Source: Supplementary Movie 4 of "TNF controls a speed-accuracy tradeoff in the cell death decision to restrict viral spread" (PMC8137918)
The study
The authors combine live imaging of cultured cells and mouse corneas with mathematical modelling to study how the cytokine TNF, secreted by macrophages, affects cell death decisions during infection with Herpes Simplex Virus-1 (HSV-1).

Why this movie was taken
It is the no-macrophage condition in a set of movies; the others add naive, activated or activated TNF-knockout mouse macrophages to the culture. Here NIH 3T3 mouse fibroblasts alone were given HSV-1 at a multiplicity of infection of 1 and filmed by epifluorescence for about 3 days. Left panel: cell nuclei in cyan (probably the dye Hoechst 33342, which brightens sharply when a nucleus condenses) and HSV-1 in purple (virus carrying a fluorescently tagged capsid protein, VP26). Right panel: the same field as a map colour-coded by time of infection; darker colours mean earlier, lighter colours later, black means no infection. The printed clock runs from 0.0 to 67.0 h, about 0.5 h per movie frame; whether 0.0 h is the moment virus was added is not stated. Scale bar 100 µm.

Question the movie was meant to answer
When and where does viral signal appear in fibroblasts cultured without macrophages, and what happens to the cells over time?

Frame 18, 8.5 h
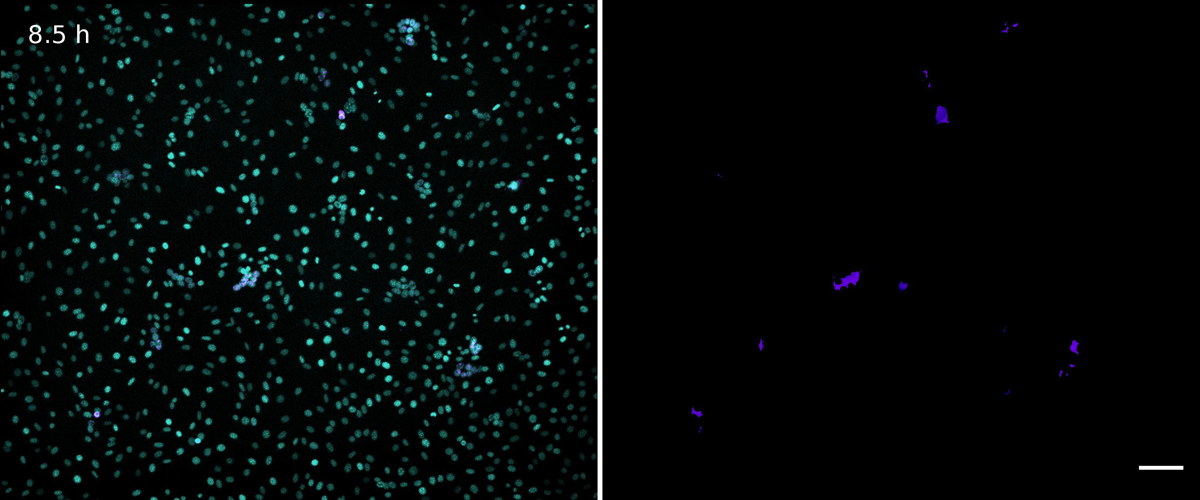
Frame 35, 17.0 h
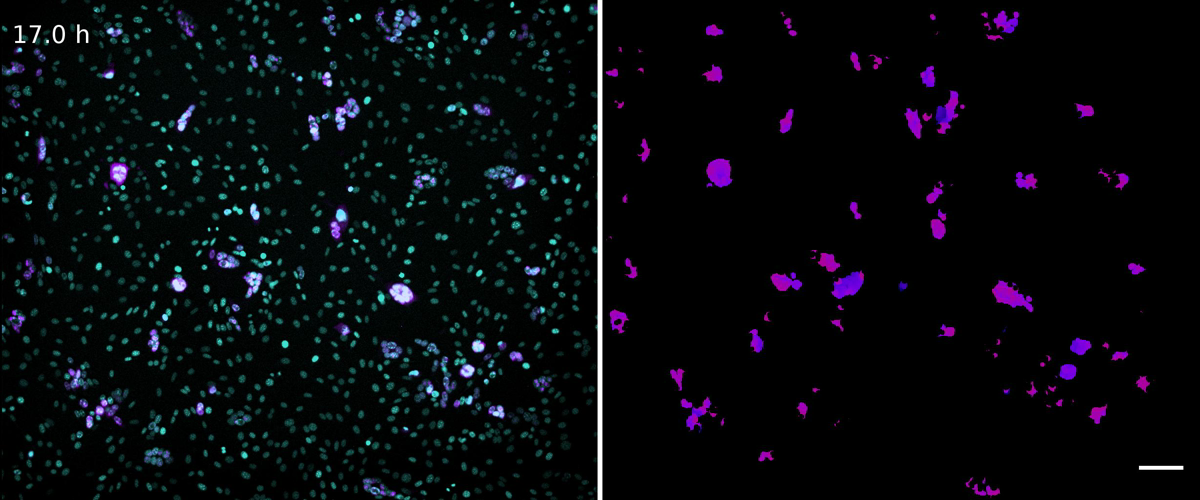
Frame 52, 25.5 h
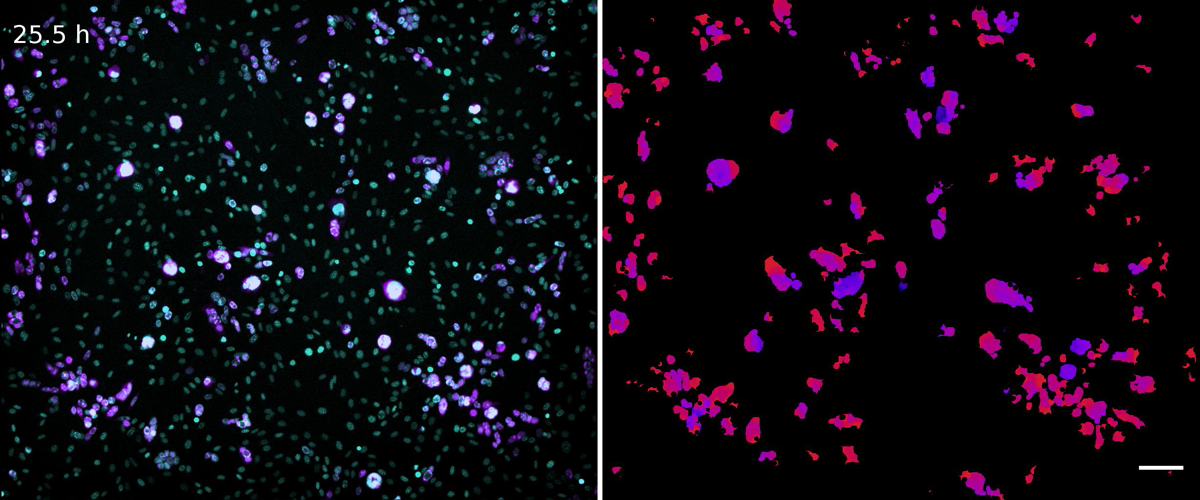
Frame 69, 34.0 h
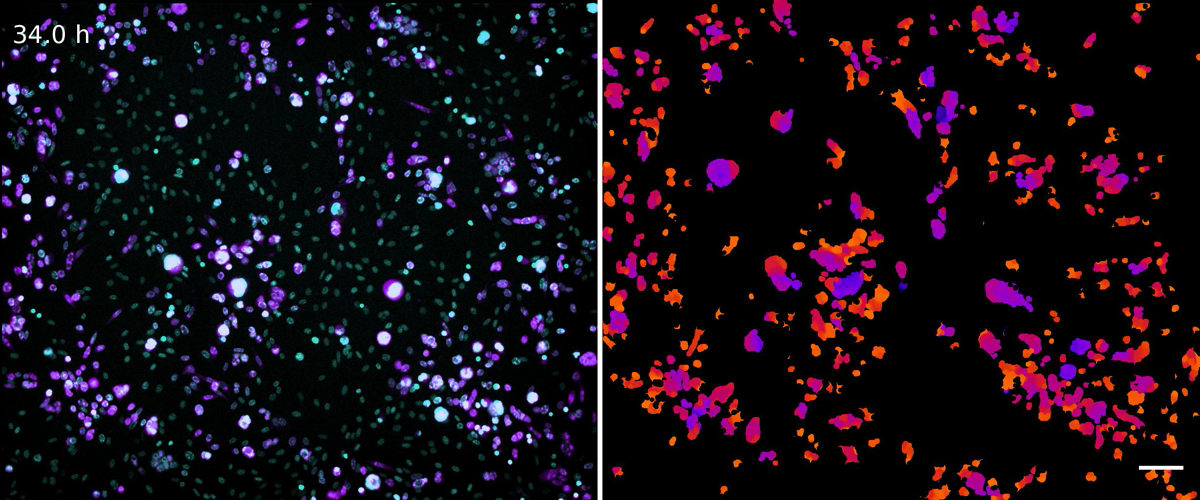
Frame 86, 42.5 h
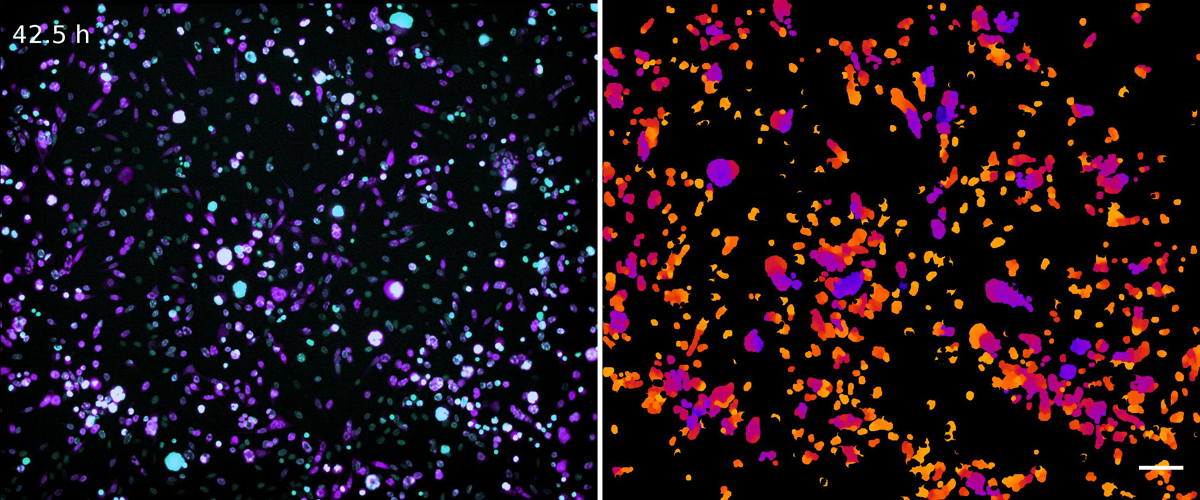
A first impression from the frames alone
Infection seems to change form, from multinucleate clusters early to mostly single cells later. Seen: most of the largest continuous patches on the time map carry early codes and lie on nuclear clusters, whereas most patches after about 17 h, and especially after 36 h, are about one nucleus in size. Inference: if all virus in the dish had the same fusion ability, later infected cells with neighbours should fuse as well. Later cells may condense before fusing, neighbours may become fusion-resistant through interferon or contraction, or the inoculum may mix fusogenic and ordinary virus. The map accumulates area as a focus drifts, which enlarges old patches, so the change must be confirmed in the nuclear images.

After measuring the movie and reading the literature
Fewer herpes infections form nuclear clusters over time
In one dish of mouse fibroblasts infected with herpes simplex virus, 9 of 20 sampled early infection sites had gathered several nuclei into a cluster that looks like a fused giant cell, against 3 of 20 a day later and 1 of 20 after that; why this happens was not tested.

Three tests that a mechanism would need cannot be run on these movies: a membrane marker for real fusion, an early marker of infection in neighbours, and interferon blockade. What follows establishes a pattern in one field, not its cause.

The first infections are often clusters. Nuclei that began apart draw together into rosettes and rows between about 4 and 16 h, sometimes before capsid signal is bright. Clumped plating does not explain them: 3 of 810 nuclei were closely packed at the start and 36 of 934 low-virus nuclei at 8 h.

Later infections cluster less. Scoring nuclei alone six hours after onset, with epoch hidden, clear clusters were 9 of 20 (3-17 h), 3 of 20 (17-33 h) and 1 of 20 (33-52 h); with ambiguous crops, 11, 7 and 3. Even early, most sampled foci were not clear clusters, so this is a falling share, not a switch. Median object size fell from 159 to 46 pixels, but brightness affects that measure.

Loss of partners does not fully explain it. With at least four low-virus neighbours and at most one infected, 11 of 44 early and 1 of 49 later foci were large. Most of the 49 date from 17-25 h (0 of 30), so the late period is barely tested. Low-virus neighbours may also be infected already.

Several results pull the other way. In foci far from earlier infection, neighbour counts did not change (rho 0.03). Close packing among low-virus nuclei declined only slowly after 20 h. The three earliest foci were single. A new group gathered beside cluster D at 19-26 h. Four clusters followed to about 30 h stopped growing, but I chose them by eye because they survived, and their counts are noisy.

Naive and TNF-knockout macrophage movies give 3, 2, 0 and 5, 2, 0 of 10; there the firm drop comes after 33 h, unmatched for partners, and rosettes form at 24-34 h. The activated-macrophage movie shows no fall (n=68). Infection stays sparse there, which, with caution, suggests that spread matters more than the clock. I therefore lean to hidden or simultaneous infection making neighbours unable to fuse (0.30), closely followed by uninfected neighbours becoming resistant and by self-limited fusion (0.20 each). A mixed inoculum remains possible.

Figs 1 and 4 and the text searched report no fusion; the Supplementary Figures were unavailable. The nearest paper opened, PMC12499918, covers syncytial variants and superinfection exclusion, but not this fall within one culture.

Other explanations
(a) Neighbours become fusion-resistant without being infected (interferon, contacts, shape), about 0.20. For: A's halt among low-VP26 nuclei; Fig 1D shows pSTING in roughly 45% of cells by 11 h without TNF at MOI 10. Against: a new group gathers next to D at 19-26 h; most cells are later infected; new rosettes form at 24-34 h in two other movies; never tested.
(b) Each fusion episode is self-limited, or late cells get more virus and pass the fusing stage quickly, about 0.20. For: rosettes A and C gather before VP26 is bright. Against: matched later foci have not enlarged at +12 h (0.00 at 17-25 h); VP26 at 3 and 6 h after onset is similar until 41 h.
(c) Mixed inoculum of syncytial and ordinary virus, about 0.12. For: early foci are mixed (9/20 clear); syncytial variants are common. Against: four of four followed clusters stop growing (selected, so weak). Repetition across movies does not help, as they probably share a stock.
(d) Later cells condense or contract first, about 0.08. For: spindle-shaped single late cells. Against: Hoechst at the focus rises little from onset to +6 h in late foci (57 to 61, 58 to 58, 63 to 63) and more in early ones (102 to 120); raw late-versus-early brightness is not comparable because staining dims.
(e) Measurement: brightness-dependent size, fewer partners, scorer bias, repeated sampling of one rosette, about 0.10. Drift and the accumulating map are excluded.

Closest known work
Nearest opened: PMC12499918. Same: syncytial (gK, gB, gD) and ordinary HSV-1 coexist in populations; gK variants fuse cells on entry and exclude superinfection faster. Differs: evolved strain F variants scored in Vero cells, not clustered share against onset time within one culture. What is left as new is only that falling share in 3T3 cells; the cause is not new or known.
PMC13556964 (opened): review; syncytial HSV-1 mutants are easily isolated in vitro, rare in clinical isolates; no fall over time in the passages read.
PMC9241892 (abstract only): gD-independent superinfection exclusion; bears on the leading explanation, not on syncytia.
PMC6570482 (abstract only): single-cell HSV-1 heterogeneity with antiviral responders; no syncytium timing.
IFITM papers such as PMC3974867 (abstracts only): interferon-induced inhibition of membrane fusion, other viruses.
Eight title/abstract searches are a limited search.

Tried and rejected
Nuclei within 14 px as sole measure: follows density, and detection splits condensed blobs. Remote foci (>35 px): 32 measurable early, then 8, 3 and 1 or none, and their neighbour counts show no trend. VP26 onsets without persistence filter in macrophage movies: only 10-20% of early events retained at 6 h; filter added in a check. Frame-wise close packing in macrophage movies: macrophages crowd around fibroblasts, already 57/780 and 50/871 at 0 h. Object size >250 px late: no higher than uninfected controls. Not run: second scorer, matched test in the macrophage movies, random sampling of rosettes for the growth test, map patch sizes.

